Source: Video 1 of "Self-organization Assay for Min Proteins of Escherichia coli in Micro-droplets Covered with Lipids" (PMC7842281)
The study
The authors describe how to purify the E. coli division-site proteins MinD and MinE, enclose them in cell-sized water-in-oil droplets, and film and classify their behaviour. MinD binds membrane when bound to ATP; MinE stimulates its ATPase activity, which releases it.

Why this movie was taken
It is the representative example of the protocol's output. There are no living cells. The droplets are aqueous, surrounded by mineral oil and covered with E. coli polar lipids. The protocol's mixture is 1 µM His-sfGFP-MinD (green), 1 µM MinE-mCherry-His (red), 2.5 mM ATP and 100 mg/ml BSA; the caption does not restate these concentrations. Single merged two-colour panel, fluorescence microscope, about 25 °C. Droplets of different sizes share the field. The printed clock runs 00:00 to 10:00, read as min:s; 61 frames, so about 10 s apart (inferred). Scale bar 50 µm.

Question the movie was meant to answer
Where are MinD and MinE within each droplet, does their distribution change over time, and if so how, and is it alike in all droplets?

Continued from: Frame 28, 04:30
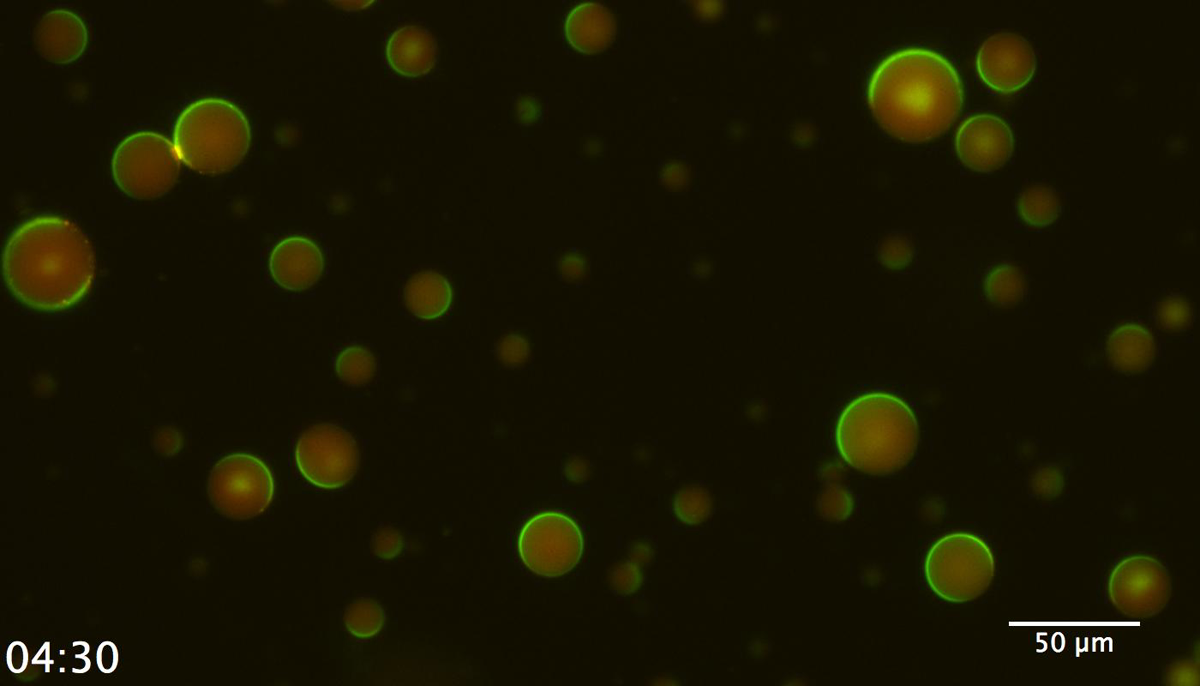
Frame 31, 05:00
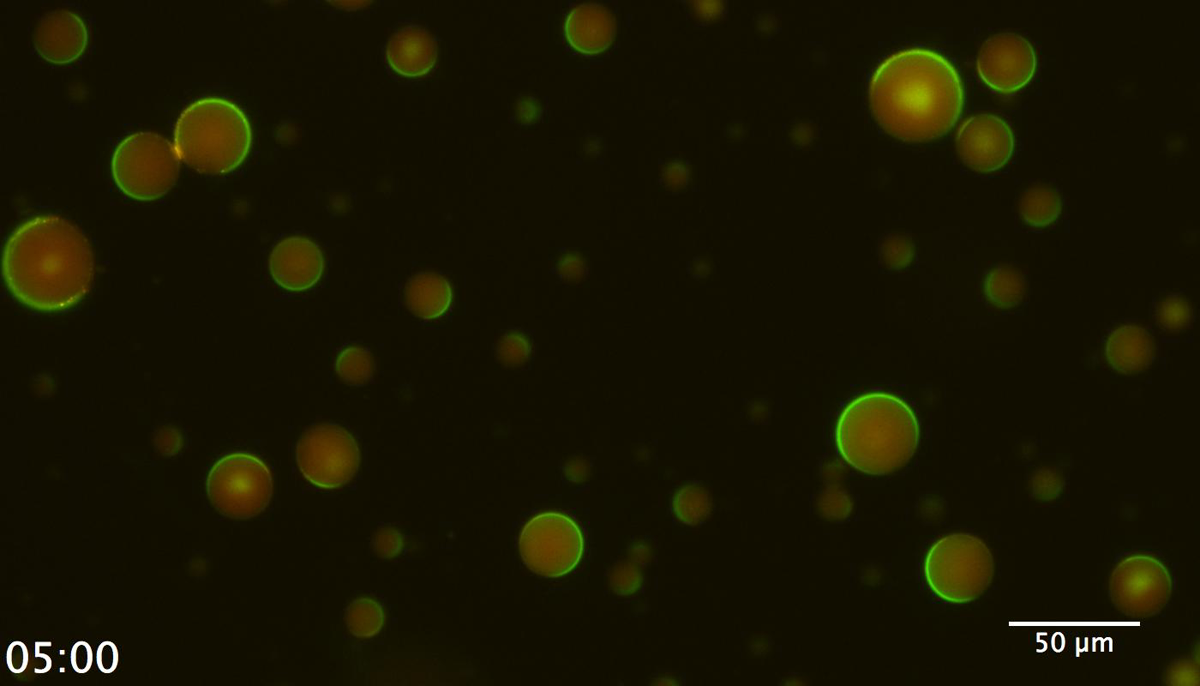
One droplet now completes a full circuit, so continuous circling is established there. In the lower-left pair's left member, the sfGFP-MinD arc moves from the top and right to the top and left, the position it held around 01:50, just over three minutes ago. The bottom-right droplet carries its arc the other way, from the left flank over the top. Opposite senses in the same field suggest that each wave keeps whatever direction its own symmetry breaking set.

The small droplet right of the large left one instead swaps top for bottom through an even rim, reversing its 03:30 switch. Here MinD probably releases and rebinds almost everywhere at once before one side wins.

The upper large right-hand droplet changes behaviour. Earlier it exchanged separate patches on opposite sides; now its upper-left arc slides over the top to the right, with MinD binding at the front while the trailing end loses sfGFP. In the larger touching droplet, MinD binding reaches the lower right while specks appear on the trailing side, near the dimming contact. This repeats MinE-linked rear clearing. The large left droplet's gap widens.

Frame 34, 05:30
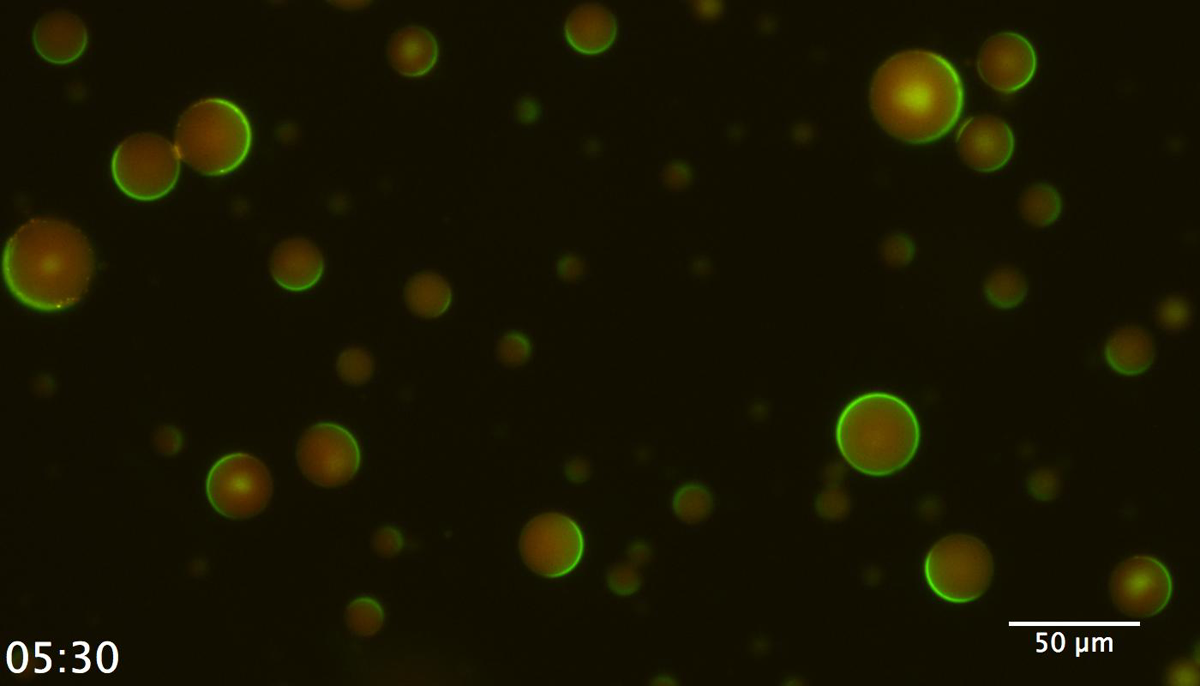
Near-complete MinD rings now look like a recurring stage of the cycle in some droplets. The droplet right of the large left one turns an almost even sfGFP-MinD rim into a strong bottom arc within about 20 s. The lower large right-hand droplet goes the other way: MinD spreads from its top and left around the bottom until the ring almost closes, as before its break at 02:30. MinD binding probably runs ahead of MinE-driven release until MinE builds up enough to strip one side.

The upper large right-hand droplet now travels instead: its arc leaves the top and slides down the right side to the bottom. The lower midfield droplet finishes moving its arc over the top to the right with no bare phase. The lower-left pair's left member starts a second circuit, from the top to the left flank, while the bottom-right droplet carries MinD from top to right, still in the opposite sense.

In the large left droplet, both speck-lined borders keep retreating from the gap. The specks stranded at the top lose sfGFP but keep some mCherry, so MinE probably lingers briefly after most MinD has left, as at the contact.

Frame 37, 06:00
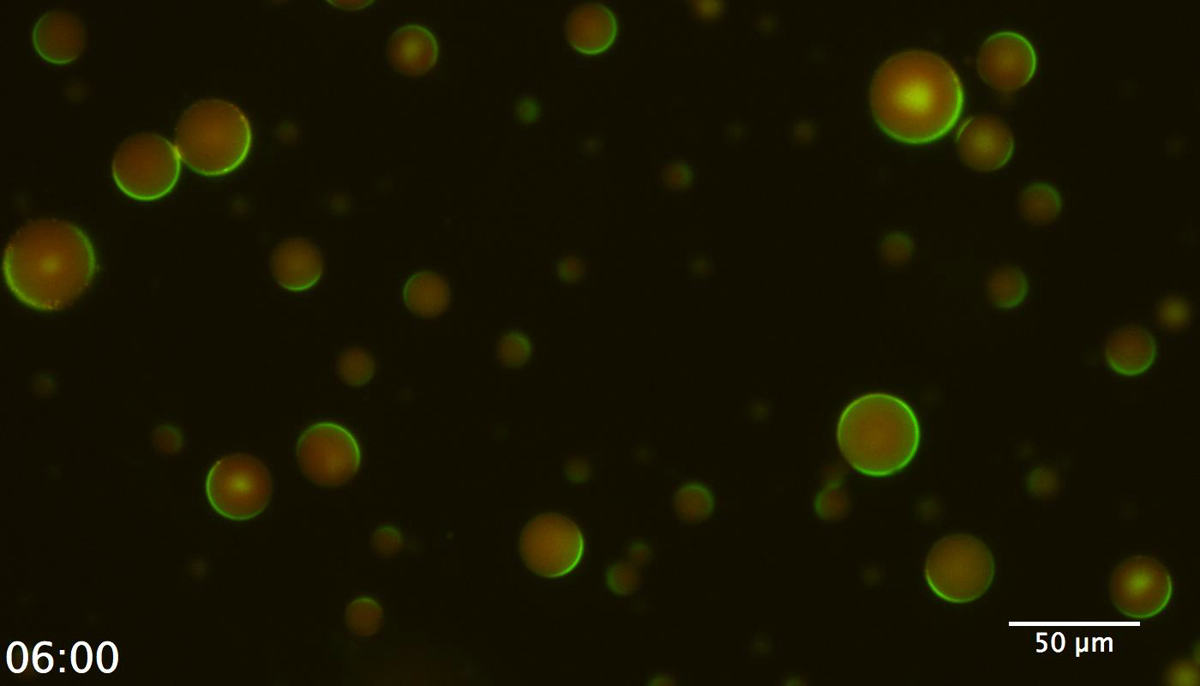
MinD is again being handed from an ageing patch to new membrane, and the larger droplets are repeating earlier steps. In the droplet nearest the scale bar, the lower-left sfGFP-MinD arc fades while the right flank begins to gain signal, as at 02:30, which puts its full period near three and a half minutes. In the large left droplet, MinD likewise rebinds on the cleared right side while the left arc persists.

The lower large right-hand ring shows the order of events before a break. At its upper left, MinD peaks at about 05:30; MinE-mCherry keeps rising there until about 05:50 while MinD has begun to fall, and the MinD then drops steeply as the right and bottom strengthen. MinE is therefore accumulating on the oldest MinD, probably preparing the break. In the larger touching droplet, MinD retreats from the upper right, leaving specks, as the contact brightens again, though the neighbour's rim contributes there.

The droplet near midfield, right of the large left one, swaps right for left through an even, dim rim in about 20–30 s. The bottom-right droplet slides its arc onward to the lower right, and the upper large right-hand one, now also travelling, is strongest there too.

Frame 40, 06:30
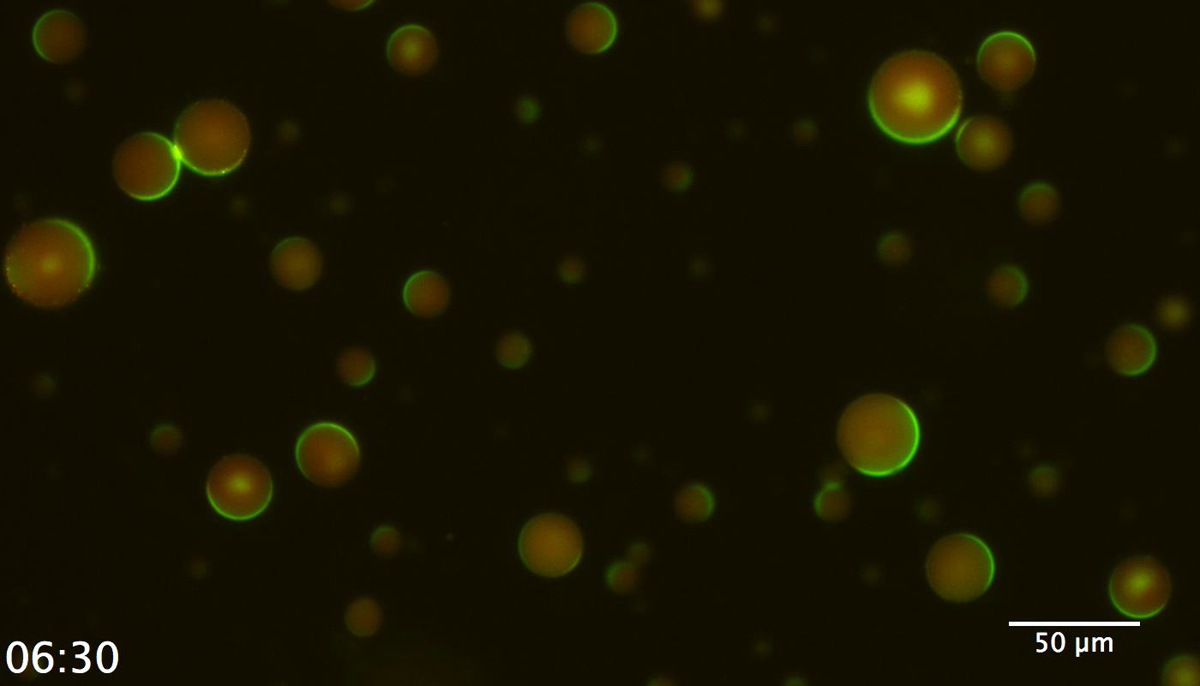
The ring in the lower large right-hand droplet breaks on the side that took on more mCherry. Its upper left loses sfGFP-MinD within about 20 s, while the right and lower-right rim brightens. MinE probably crossed the threshold for release there, and part of the freed MinD recharged with ATP and reinforced the surviving patch. The break at 02:30 left a similar crescent, so this droplet repeats in just over four minutes along roughly the same axis.

The large left droplet's left and lower arc crumbles into mixed-signal specks as its right arc strengthens, as at 03:00, again giving a period near three and a half minutes. The droplet nearest the scale bar restores its right arc on a similar schedule.

Circling also persists: the bottom-right droplet's arc reaches the lower left, nearly closing a circuit, and the upper large right-hand droplet's arc moves on along its bottom in the same sense. Right of the large left droplet, the bottom arc fades before a faint upper-left one appears, a switch still under way.

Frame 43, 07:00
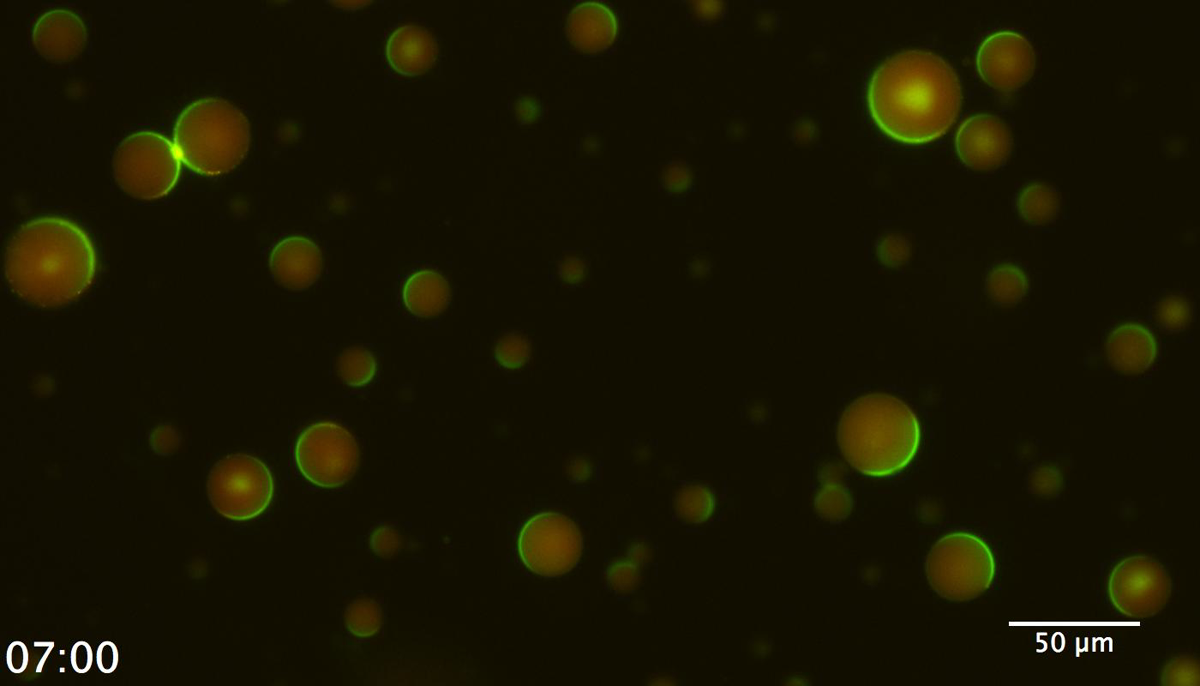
Two droplets now fix the period of the circling waves. The bottom-right droplet brings its sfGFP-MinD arc onto the left flank, and the lower-left pair's left member carries its arc from the bottom toward the right, each returning close to its 04:00 position in the opposite sense. Both circuits therefore take about three minutes. In both, a fainter MinE-mCherry crescent follows the MinD arc, rising roughly 10–15 s later at each point of membrane. MinE at the tail was also reported in earlier droplets (PMC6667215) and explains why the rear is where MinD leaves.

Switching continues alongside. The lower midfield droplet loses a weak right-hand arc and builds a strong left one within about 20 s, while the droplet right of the large left one completes its bottom-to-top exchange. The lower-left pair's right member, which had switched, instead slides its arc from the upper right over the top to the left.

The large left droplet sheds most of its specks as its right arc lengthens over the top, replaying 03:30. In the larger touching droplet, speck-marked MinD retreats along the bottom while new binding spreads from the contact. The lower large right-hand crescent holds, consistent with its long dwell.

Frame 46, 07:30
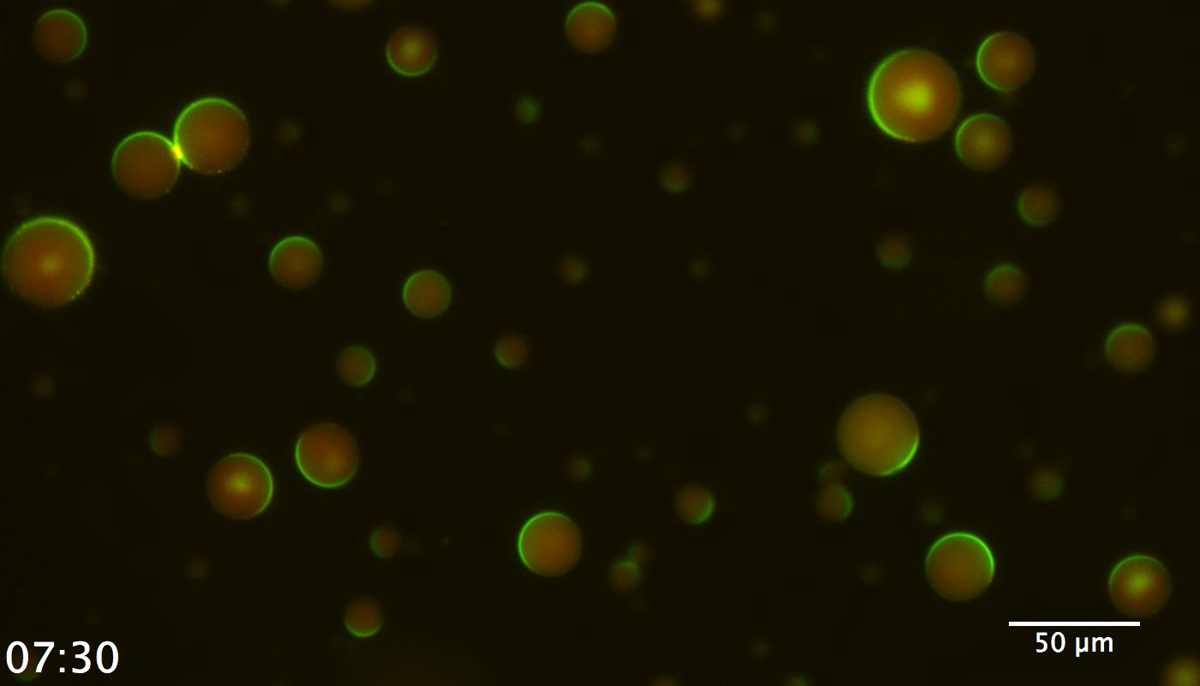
The lower large right-hand droplet is releasing MinD, this time more gradually than its ring break. Its sfGFP-MinD crescent retreats from the right and bottom to a short lower-right remnant over 30 s, while the interior gains a little sfGFP signal. Freed MinD probably enters the lumen faster than it rebinds. The same remnant appeared at 03:30, giving a second estimate of about four minutes for its cycle.

Two droplets that used to switch are now clearly circling. The upper large one slides its arc from the bottom onto the left and upper-left rim, in one unbroken movement since 05:00. The lower-left pair's right member, which switched through a bare rim at 02:00, slides its arc from the left along the bottom. A droplet's mode is therefore not permanent. In earlier droplets pole-to-pole oscillation likewise gave way to travelling waves (PMC6667215).

The larger touching droplet extends MinD from the contact over the top as the bottom specks thin, a little over three minutes after it last did so. The small droplet below the lower large one still switches left to right within 20 s.

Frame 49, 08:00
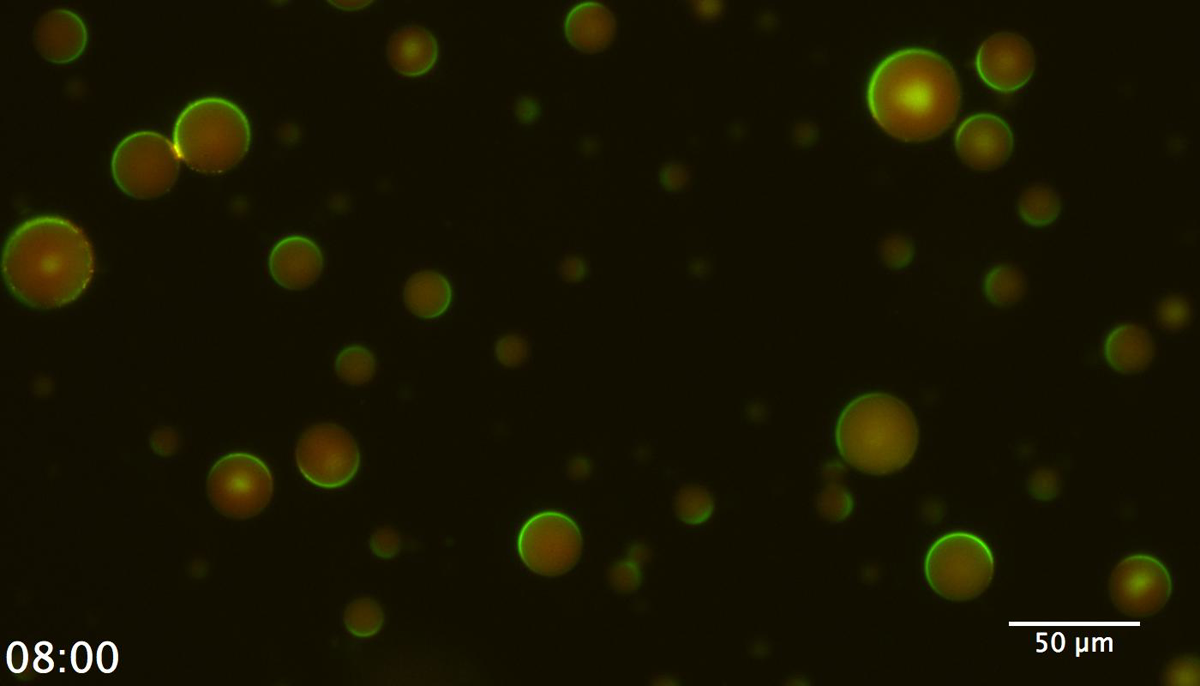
The lower large right-hand droplet hands its MinD across the lumen again. The lower-right sfGFP-MinD remnant shrinks from its ends and is gone by 08:00. A faint left rim is already present before the remnant disappears, then begins to strengthen. No arc travels around the rim between the two sites, so MinD probably detaches, recharges with ATP in the lumen and rebinds where MinE is sparse. The same exchange occurred at 04:00, so a four-minute cycle along a similar axis now fits the break, remnant and rebinding stages.

The large left droplet replays 04:30 after about three and a half minutes: its right arc breaks into mixed-signal specks while the left and lower rim gains MinD.

Circling persists too. The upper large right-hand droplet carries its arc from the left flank toward the top, and the lower-left pair's right member slides its arc on from the bottom to the lower right. The droplet right of midfield's large left neighbours instead swaps left for right within about 20 s. Separately, sfGFP at the centre of the upper large droplet has nearly doubled since 00:00, too steadily to be part of the wave; it may be MinD on membrane out of focus, or aggregated protein.

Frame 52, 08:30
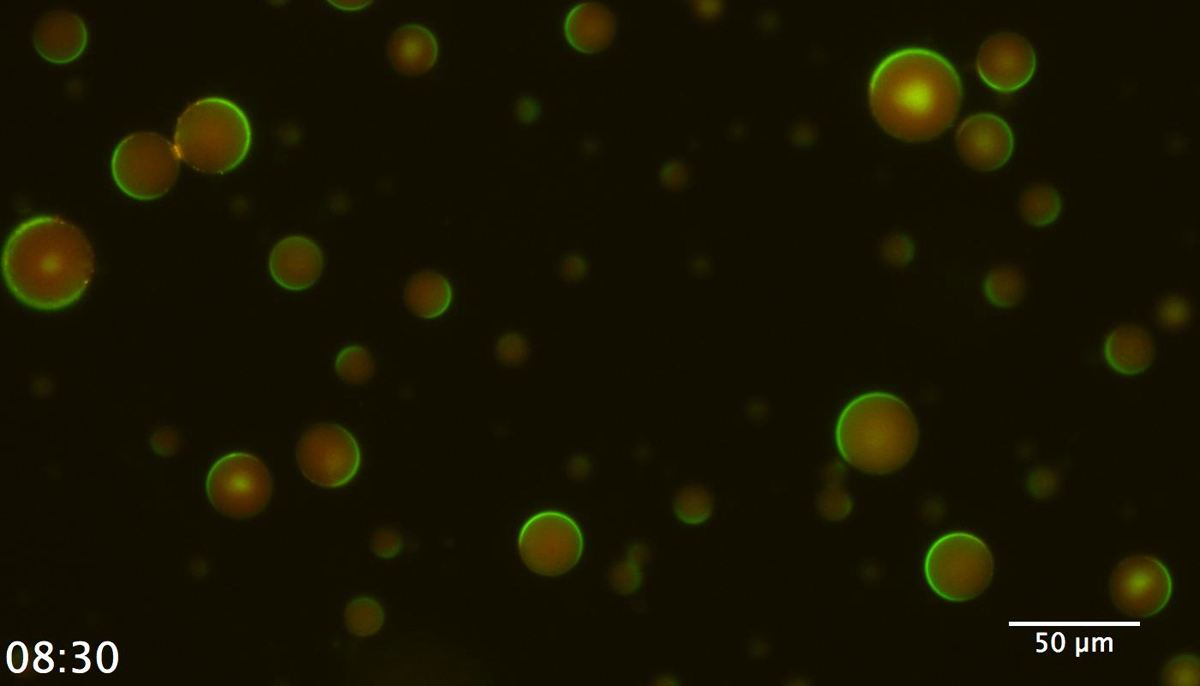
MinE-linked clearing is running through both speck-forming droplets. In the larger touching droplet, sfGFP-MinD leaves the contact and upper-left rim over about 20–30 s while the right-hand arc strengthens and extends downward. The specks left behind keep mCherry, including well away from the contact, where no neighbouring rim can contribute. This supports MinE outlasting most of the MinD, and the freed MinD probably recharges and joins the growing arc. In the large left droplet, the speck-lined gap widens on the right as the left crescent brightens. Both repeat 05:00 about three and a half minutes later.

The droplet right of the large left one again moves MinD from top to bottom, but less symmetrically than at 05:00: the arc extends down its left side before the top fades, leaving a lower-left bias, while the right stays dim. A weak travelling component may be entering a droplet that had switched.

Circling continues: the lower-left pair's right member carries its arc from the bottom to the right flank, in the same sense as its partner, while the bottom-right droplet moves its arc from top to right, in the opposite sense. The upper large right-hand droplet brings its arc back over the top, almost completing a circuit since 05:00.

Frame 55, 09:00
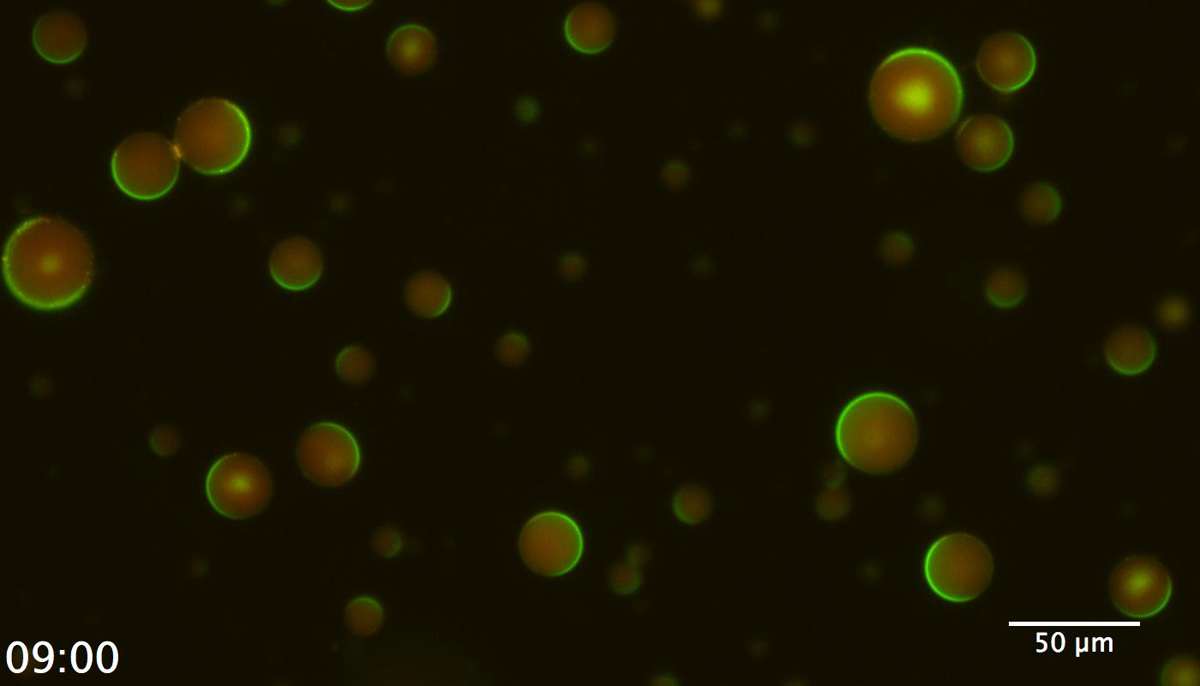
MinD binding settles on one side of several droplets, mostly by sliding. In the droplet right of the large left one, the remaining top and left signal fades and a bottom sfGFP-MinD arc strengthens within about 20–30 s, repeating 05:30 about three and a half minutes later. MinE probably tips release ahead of binding at the top, while cooperative recruitment lets the bottom win the recharged MinD. The droplet nearest the scale bar now slides its arc from the top along the left flank to the lower left with no bare phase, where at 01:00 it exchanged separate patches.

In the lower midfield droplet, MinD slides from the top to the right flank as the left empties, as around 05:00, whereas its return to the left at 07:00 was a switch, so this droplet mixes modes within one cycle. The lower-left pair keeps circling: one arc moves from top to left flank, its partner's from right flank toward the top. The upper large right-hand droplet completes its circuit in just under four minutes, its arc again spanning the top and upper right as around 05:00.

The large left crescent persists, but its upper-left part turns granular, probably as MinE clusters form on older MinD.

